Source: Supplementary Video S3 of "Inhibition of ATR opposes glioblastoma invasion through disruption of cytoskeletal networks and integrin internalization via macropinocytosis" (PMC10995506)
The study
The authors use patient-derived glioblastoma cells to ask whether the kinase ATR has a part in cell movement, uptake of extracellular material and integrin trafficking, comparing ATR inhibitors with solvent.

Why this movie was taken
It is the solvent (DMSO) control of a pair; the other movie has the ATR inhibitor VE822. Living G7 human glioblastoma cells on fibronectin transiently express GFP-tagged α5 integrin (green). They were given 70 kDa Texas red dextran (red), a fluid-phase marker taken up mainly by macropinocytosis, for 30 min before DMSO was added. Yellow is overlap of green and red. The authors imaged growth-cone-like structures at the ends of neurite-like projections. Single panel, Airyscan super-resolution time-lapse, 40x oil objective, 37°C. The small printed clock starts at 0 and appears to read about 8.5 min in the last usable frame; 20 frames. Scale bar 2 µm.

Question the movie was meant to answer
Where and when do dextran and α5 integrin appear in or near this structure, do they coincide, and how do the cell edge and any labelled compartments behave over time?

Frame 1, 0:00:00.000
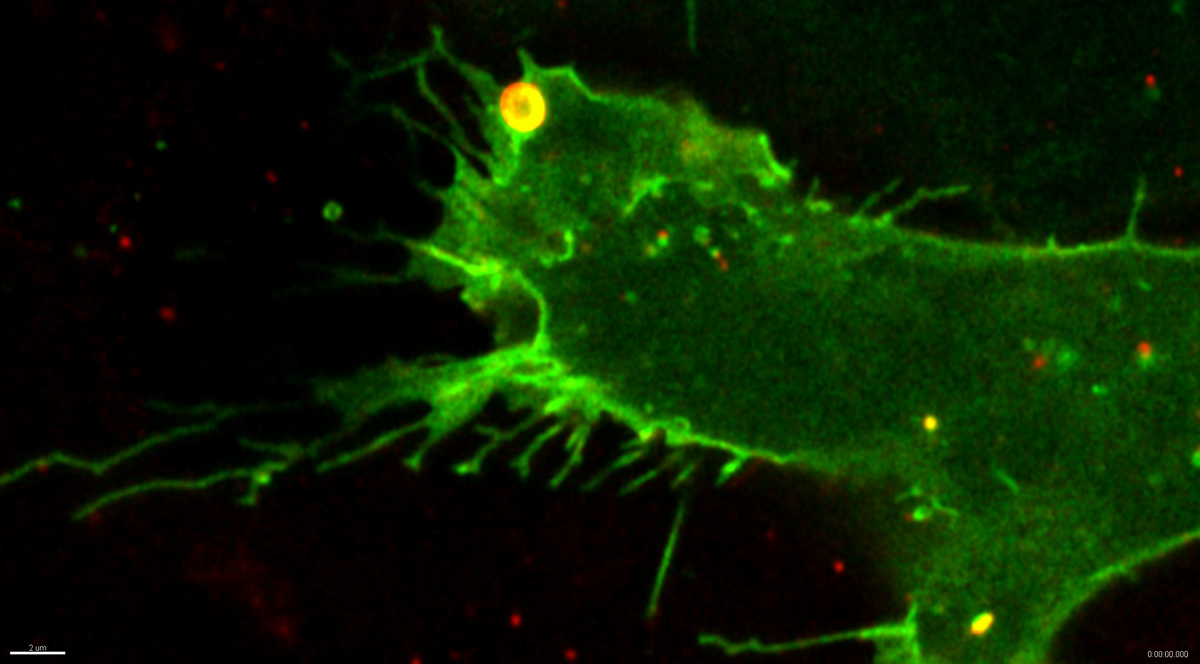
This is the growth-cone-like tip of a glioblastoma cell projection, where actin-driven protrusion, integrin adhesion to fibronectin and fluid uptake take place side by side. α5 pairs with β1 integrin to bind fibronectin. Integrins are known to be internalised and recycled to the surface, and macropinocytosis is one way in: membrane ruffles fold over and seal, trapping fluid and surface proteins in large vesicles. The study asks whether ATR supports this traffic; this DMSO control shows it with ATR uninhibited.

At the start, the tip has a broad, lamella-like sheet and many filopodia or retraction fibres, all outlined by α5-GFP. Integrin is concentrated along the lower margin and in short curved folds within the sheet, probably ruffles. One round body about 1.7 µm across, at the leading margin, carries strong α5 and dextran together, strongest around its rim. Its size suits a macropinosome, but one frame cannot show whether it is sealed, or exclude material stuck to the surface. Further back, two smaller compartments carry both labels, while other puncta hold dextran and α5 side by side, so overlap is only partial. The surrounding medium is dark apart from scattered dextran specks, so much of the internal dextran was probably taken up during the earlier loading.

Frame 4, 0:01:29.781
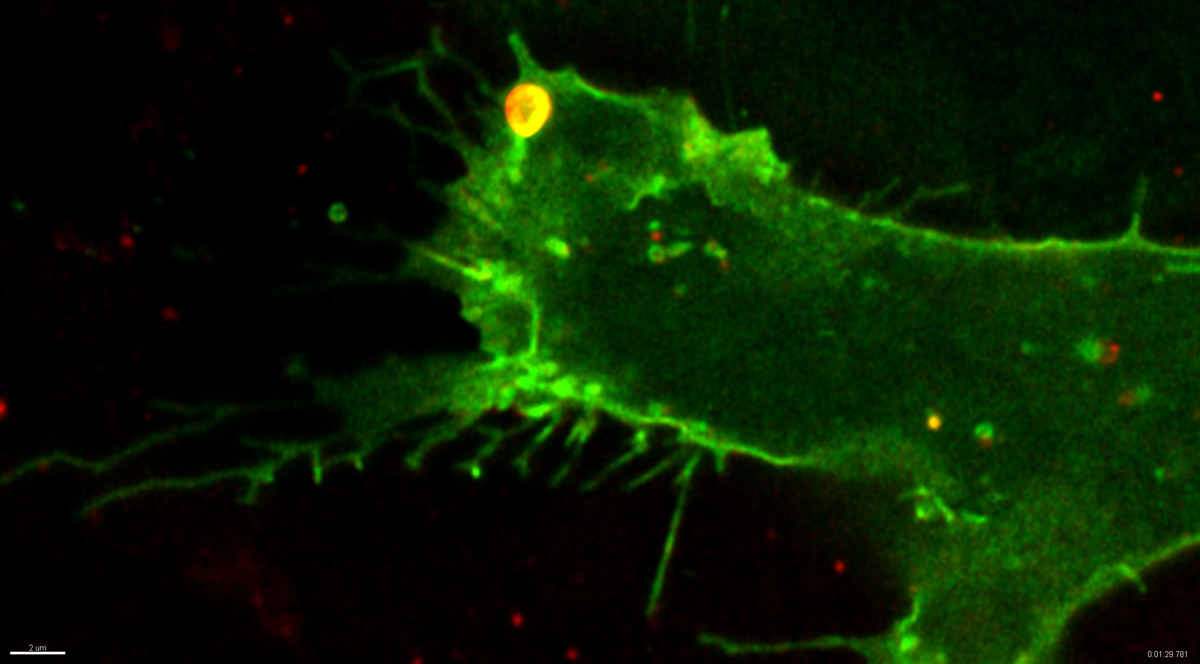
The tip keeps remodelling its membrane, and one α5-rich fold behaves like a ruffle closing on itself. The hook-shaped fold behind the leading edge becomes a ring by about 30 s, then by about 1 min a compact α5-bright body that persists. This supports the earlier ruffle reading and suggests formation of an endocytic vesicle, though sealing is not shown, and a fold collapsing without uptake would look similar. The ring holds no obvious dextran, which is unsurprising if little remains in the medium.

A thin sheet fills the notch between the two lobes of the leading edge, probably by actin-driven protrusion, while the folds along the lower margin break into discrete α5-rich patches. The large double-labelled body barely moves and keeps both signals. Deeper compartments shift within 30 s; several pair an α5 rim with dextran inside or alongside, so contact is common but overlap is incomplete. The double-labelled compartment near the rear branch fades from view, possibly by leaving focus.

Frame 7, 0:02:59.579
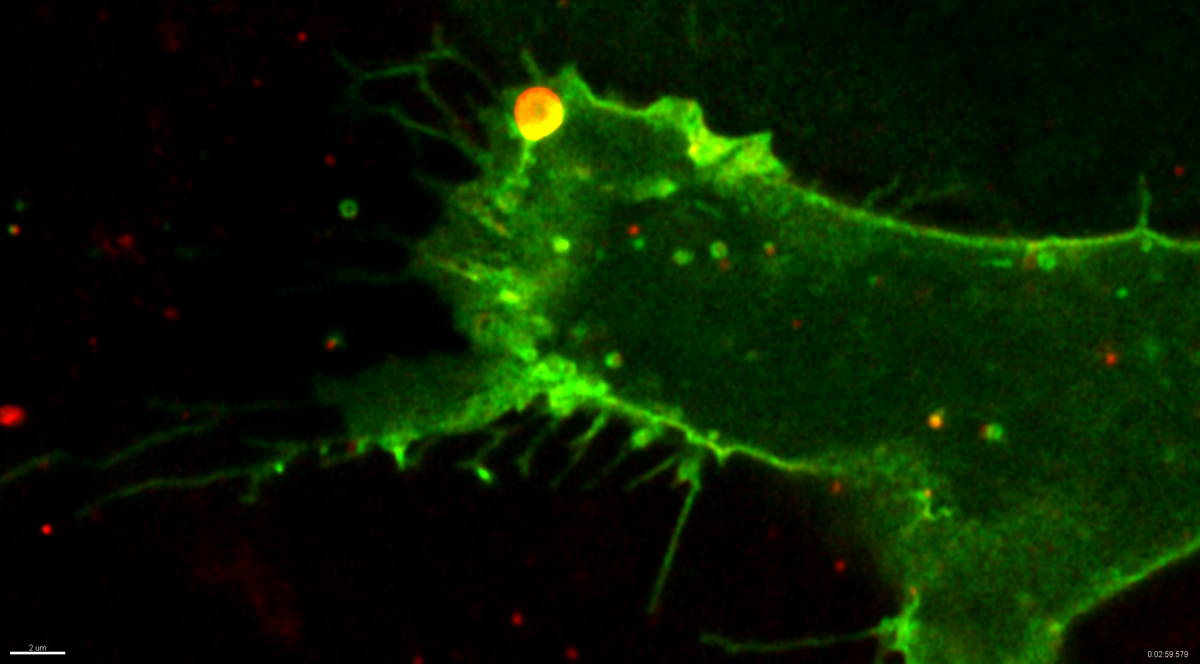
The tip reorganises its surface with little net advance. A long α5-rich fold behind the front bends by about 2 min and is gone by 2:30, its integrin now spread through patchy membrane, so this ruffle probably flattened or disassembled without a visible vesicle pinching off there. The compact body from the earlier ring-closing rounds up but stays put. It carries a weak dextran signal toward one end, only modestly above that of equally bright α5 membrane, so some fluid may have been trapped with the integrin but spill-over between channels is not excluded.

Just inside the lower margin, an α5-rimmed compartment carrying dextran appears at about 2 min and persists; it may have formed there or moved into focus. Deeper, a dextran punctum and an α5 punctum travel together while changing sides, suggesting contacting endosomes or separate domains of one compartment, though motion between channel captures could exaggerate the offset. The large body stays at the edge, its balance shifting toward dextran, perhaps through integrin loss, GFP bleaching or focus. Double-labelled particles beyond the edge warn that overlap alone does not prove uptake.

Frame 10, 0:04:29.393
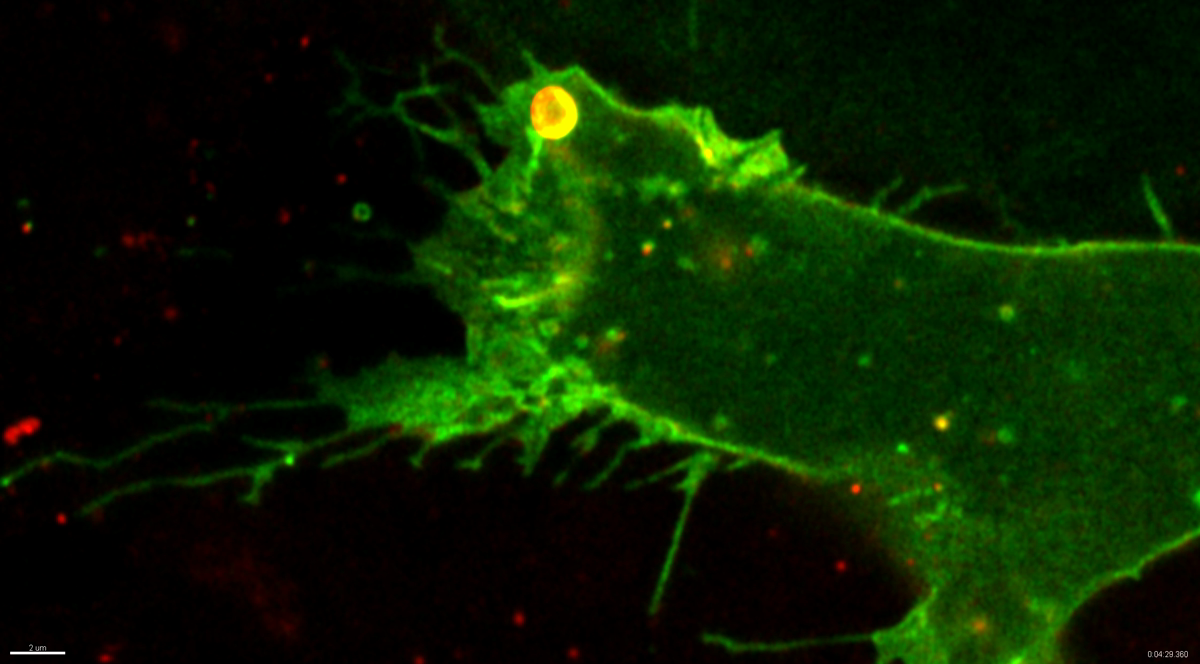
The tip builds a new α5-rich fold, and dextran signal gathers on it. The fold starts as a short curved patch at 3:29 and lengthens into a bright band, while a diffuse α5 arc forms from its inner end toward the large body. By 4:29 the dextran signal in the bright parts of the fold is about twice that of equally bright membrane at the lower margin. Fluid caught between ruffles, dextran stuck to membrane or clustered small endosomes could all explain this; α5 gathering along a matrix adhesion would not by itself.

The lower lobe turns from faint to textured and bright, suggesting membrane delivery, ruffling or movement into focus. At its base, α5 outlines small loops with dark centres.

The compact body from the earlier ring-closing is small and double-labelled at 3:29 and lost by about 4 min, through transport, fusion or defocus. Deeper, the travelling dextran–α5 pair overlaps by 3:29 and stays together. Inside the lower margin a blurred dextran haze joins the α5-rimmed vesicle, so its dextran partner may be a second compartment.

The large body shifts inward about 0.5 µm as thin membrane extends past it, and its α5 overlap partly recovers, arguing for focus or rotation over bleaching.

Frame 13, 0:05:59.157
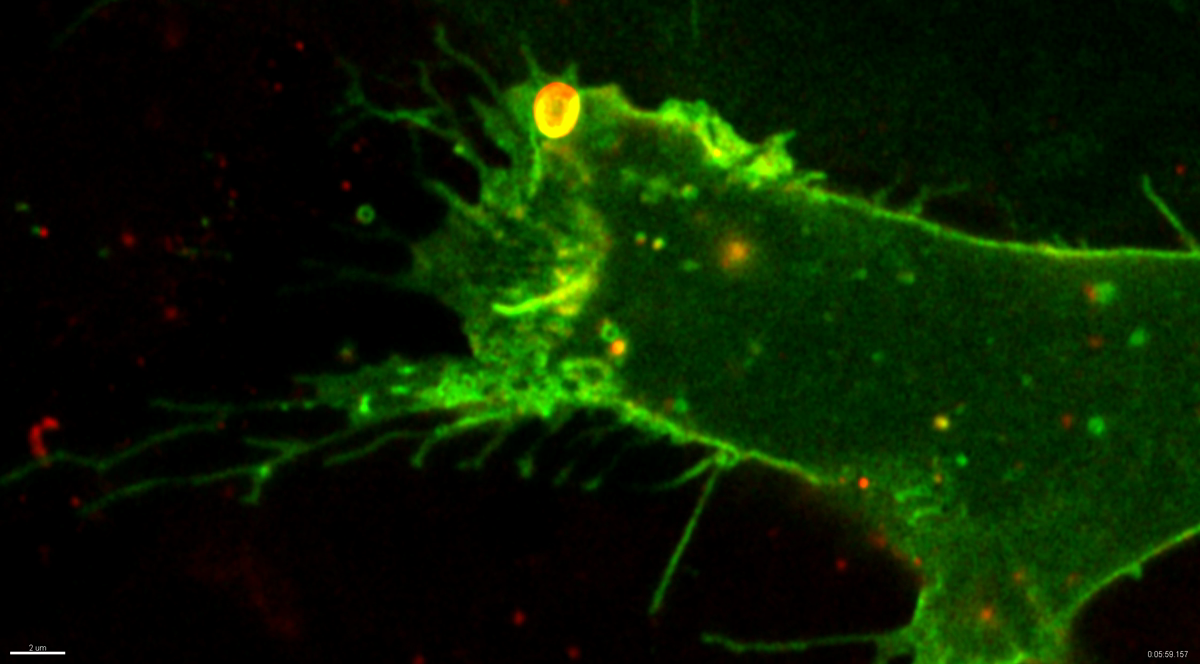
The tip takes back part of its recent lower-lobe protrusion and folds that membrane near the base. The even α5-bearing sheet thins from its outer end and breaks into bright patches, so local ruffling or retraction now probably outweighs spreading. At its base, branching folds resolve between 5:29 and 5:59 into an α5-rimmed loop about 1 µm across. This resembles the earlier ring-closing and may be a forming cup, but it holds no clear dextran and sealing is not shown.

The nearby fold, in contrast, stays as a band for over two minutes without closing. Its brightest parts keep about twice the dextran signal of similar membrane at the lower margin, which suits trapped fluid or packed vesicles better than a matrix adhesion alone.

Just inside the lower margin, the dextran haze gives way to a compact double-labelled compartment touching the α5-rimmed vesicle. The two move about 1 µm apart by 5:29, then approach again, favouring two distinct, intermittently touching endosomes. Deeper, two small double-labelled puncta draw close but do not visibly fuse. Behind them a larger compartment shows as a blurred spot of dextran with some α5, probably out of focus.

The large body stays at the edge and keeps both labels; its enclosure remains unproven.

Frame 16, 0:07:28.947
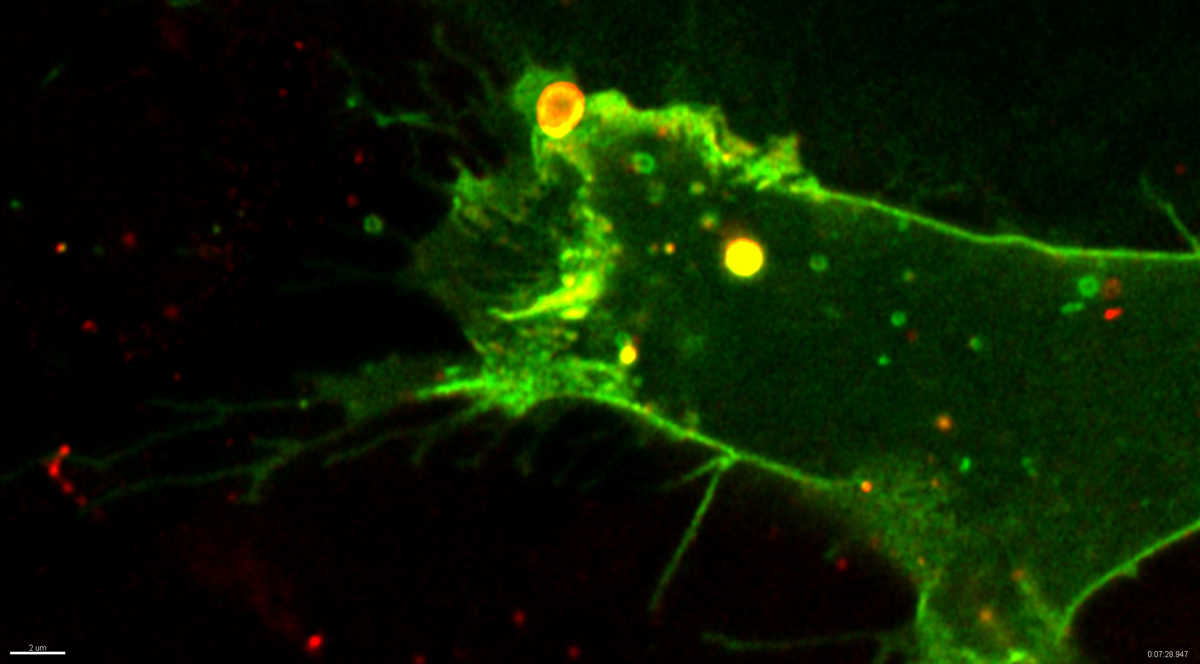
A large internal compartment comes to dominate the traffic behind the front, but it probably moved vertically into focus rather than forming there. At 5:59 it is a blurred, dextran-dominated spot; by 6:29 it has a wide α5 signal, and by 6:59 it is a bright double-labelled body about 1.5 µm across. Its size fits a macropinosome or fused endosome, though saturation hides whether α5 lies only on its membrane. Filopodia, retraction fibres and fixed dextran specks dim clearly only at 7:29, after it has brightened. The focal plane probably rose then, but that comes too late to explain its arrival, so the compartment itself probably moved into the plane. α5-rimmed vesicles, including one near the upper margin from 6:29, are mostly without clear dextran inside.

The loop at the lower-lobe base flattens and opens into strands by 7:29, so it probably did not seal. The lower lobe keeps thinning, while α5-bearing membrane thickens along the upper margin, consistent with ruffling. The inner pair stays in contact, its dextran partner now overlapping α5 more strongly. The edge body barely moves.

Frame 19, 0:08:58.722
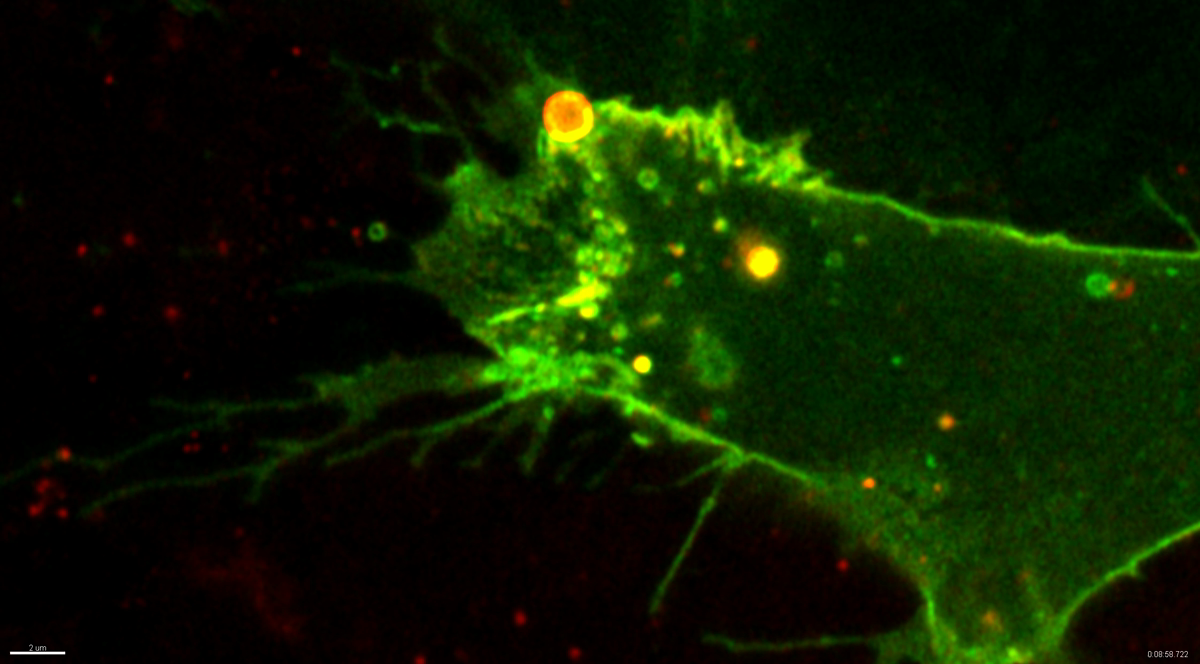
The tip's long-lived α5 fold now loses its broad inner end, leaving a thinner band with small α5-rimmed loops and puncta behind it. That favours a ruffle over a stable adhesion for this part, probably through membrane folding or vesicle formation. Several of the puncta and the remaining fold carry dextran signal above that of equally bright membrane at the lower margin, so fluid may have been caught as the fold broke up. The loops could still be connected to the surface, and no single cup is seen sealing.

A diffuse α5 ring nearly 2 µm across appears deeper by 7:59 and sharpens without obvious dextran. It could be a large vesicle or a dorsal cup coming into focus.

Near the lower margin, the double-labelled compartment stays compact, with an α5-rimmed vesicle about 1.4 µm away, probably its former partner, again suggesting transient contact. The large internal compartment keeps both labels and moves about 0.6 µm away from the front, while an offset dextran haze suggests a second compartment out of focus.

Upper-margin ruffles sharpen into spikes, and the lower lobe loses its bright α5 spike. The edge body shifts slightly inward but remains at the margin; its uptake is still unproven.

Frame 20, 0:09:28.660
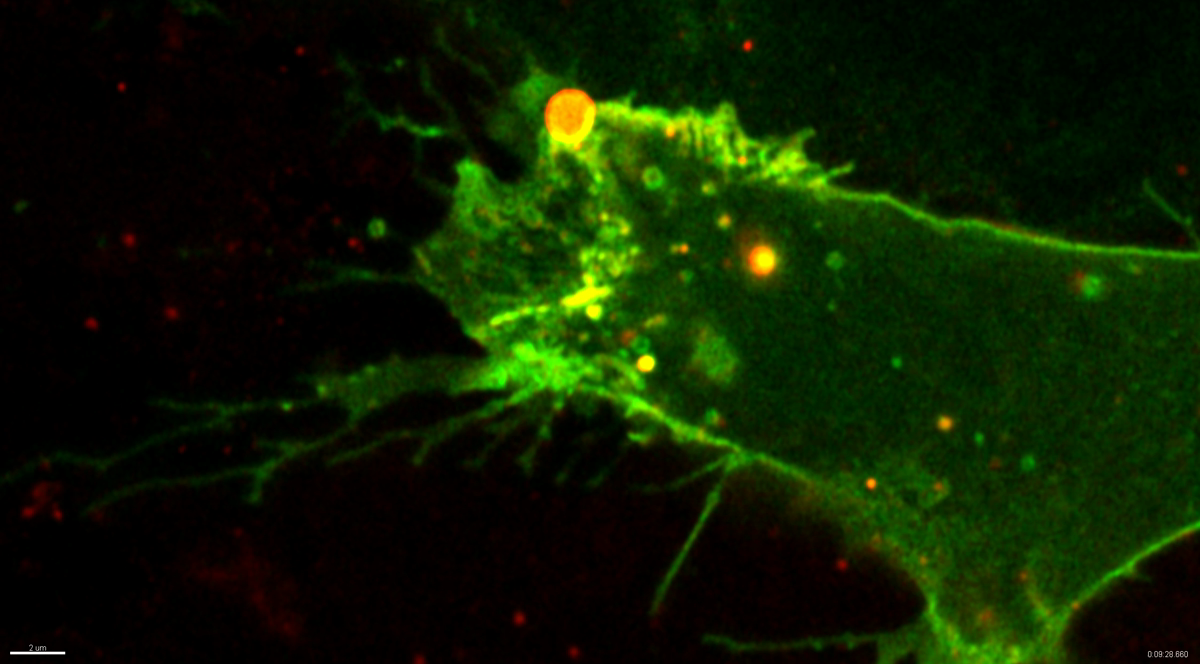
The tip ends the movie still remodelling, with α5-bearing membrane folding into the upper lobe of the front. There, even sheet gives way to a brighter, pointed edge and small curved α5 outlines, probably ruffles or open cups, with little dextran. The long-lived fold remains as a broken band that still carries dextran signal with its α5.

Near the lower margin, the α5-rimmed vesicle returns to about 0.7 µm from the compact double-labelled compartment, with a dextran spot beside it, supporting repeated contact without visible fusion. Two other α5–dextran pairs, one deep and one by the lower margin, swap sides. They could be tumbling docked endosomes, but the deep pair's dextran outline is about as large as its α5 rim, so a single vesicle moving between channel captures fits at least as well.

The large internal compartment loses α5 overlap on one side, and the 2 µm ring blurs and fills in; focal drift could explain both. The edge body's α5 overlap is strongest on its cell-facing side, with thin membrane brightening beyond it. That fits a surface contact or partial cup at least as well as a sealed macropinosome.

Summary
At this glioblastoma projection tip, membrane protrusion and folding run beside traffic of α5 integrin and dextran, with ATR uninhibited. The front ruffled continually but made no net advance over the 9:28 shown on the clock. An α5-rich fold closed into a ring and then a compact body by about 1 min; it was lost by 4 min, and sealing was never shown. A new fold appeared at 3:29, lengthened, gathered dextran signal, then broke into a band and puncta by 9:28. The lower lobe filled by about 4:30 and thinned from about 5:30, while upper-margin ruffles thickened and became spiky from 7:29.

Behind the front, α5 and dextran puncta met, separated and met again. A large double-labelled compartment, hazy from 4:29, dominated from 6:59, probably by moving into the focal plane. The edge body shifted about 1.6 µm rearward along the margin, mostly between 2:30 and 4:30. Its enclosure remains unproven.

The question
The movie answers partly. Dextran and α5 coincide in the edge body throughout, in one deep compartment in all frames, in a compartment near the lower margin (clearest from 5:59), and in the large internal body (6:59 to 9:28). Dextran signal also builds on the new fold, to about twice that of equally bright lower-margin membrane between 4:29 and 6:00, and rises more gradually on the upper-margin ruffles. Elsewhere the labels lie side by side or alone, and many α5-rimmed vesicles lack clear dextran. The edge ruffles without sustained advance, and labelled compartments persist, drift and touch.

This is compatible with macropinocytic carriage of α5, which has been studied in other cells (PMC8236918), but no dextran-filled cup was seen sealing and moving inward. Some dextran-channel signal follows α5 even on filopodia, so faint overlap is not evidence; one plane, late focus change and possible channel delay add limits. In Video S4 of the same paper, round bodies with signal in both channels rest outside the cell, so the edge body need not be internal. One control movie says nothing about ATR's effect.

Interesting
1. An α5-positive ring outside the leading edge, about 0.7 µm across, drifts roughly 1.6 µm toward the cell. Two dextran specks near it travel about 2.5 and 3.7 µm inward, while specks elsewhere stay fixed. They may ride faint filopodia or pulled matrix; the ring may be a migrasome-like vesicle. At 0.2–0.4 µm/min they are slower than retrograde flow on HeLa protrusions, 1–5 µm/min (PMC2518865). The motion is fairly certain, the cause a guess. Test with actin, membrane and labelled-fibronectin markers, tetraspanin-4 and myosin II inhibition.

2. Dextran signal rises on the new fold from 3:29 and remains in its late puncta. Ruffles could be trapping fluid and α5 together, or dextran could be sticking to membrane. Confidence is good that the signal rises, low for uptake. Test with a washable or pH-sensitive dextran, Rab5 and z-stacks.

3. α5 and dextran compartments repeatedly approach and separate near the lower margin (about 5:29 to 9:28). This could be transient docking with content exchange, or chance encounters. Confidence is moderate for proximity, low for exchange. Test with simultaneous two-channel 3D tracking and photoactivatable α5.

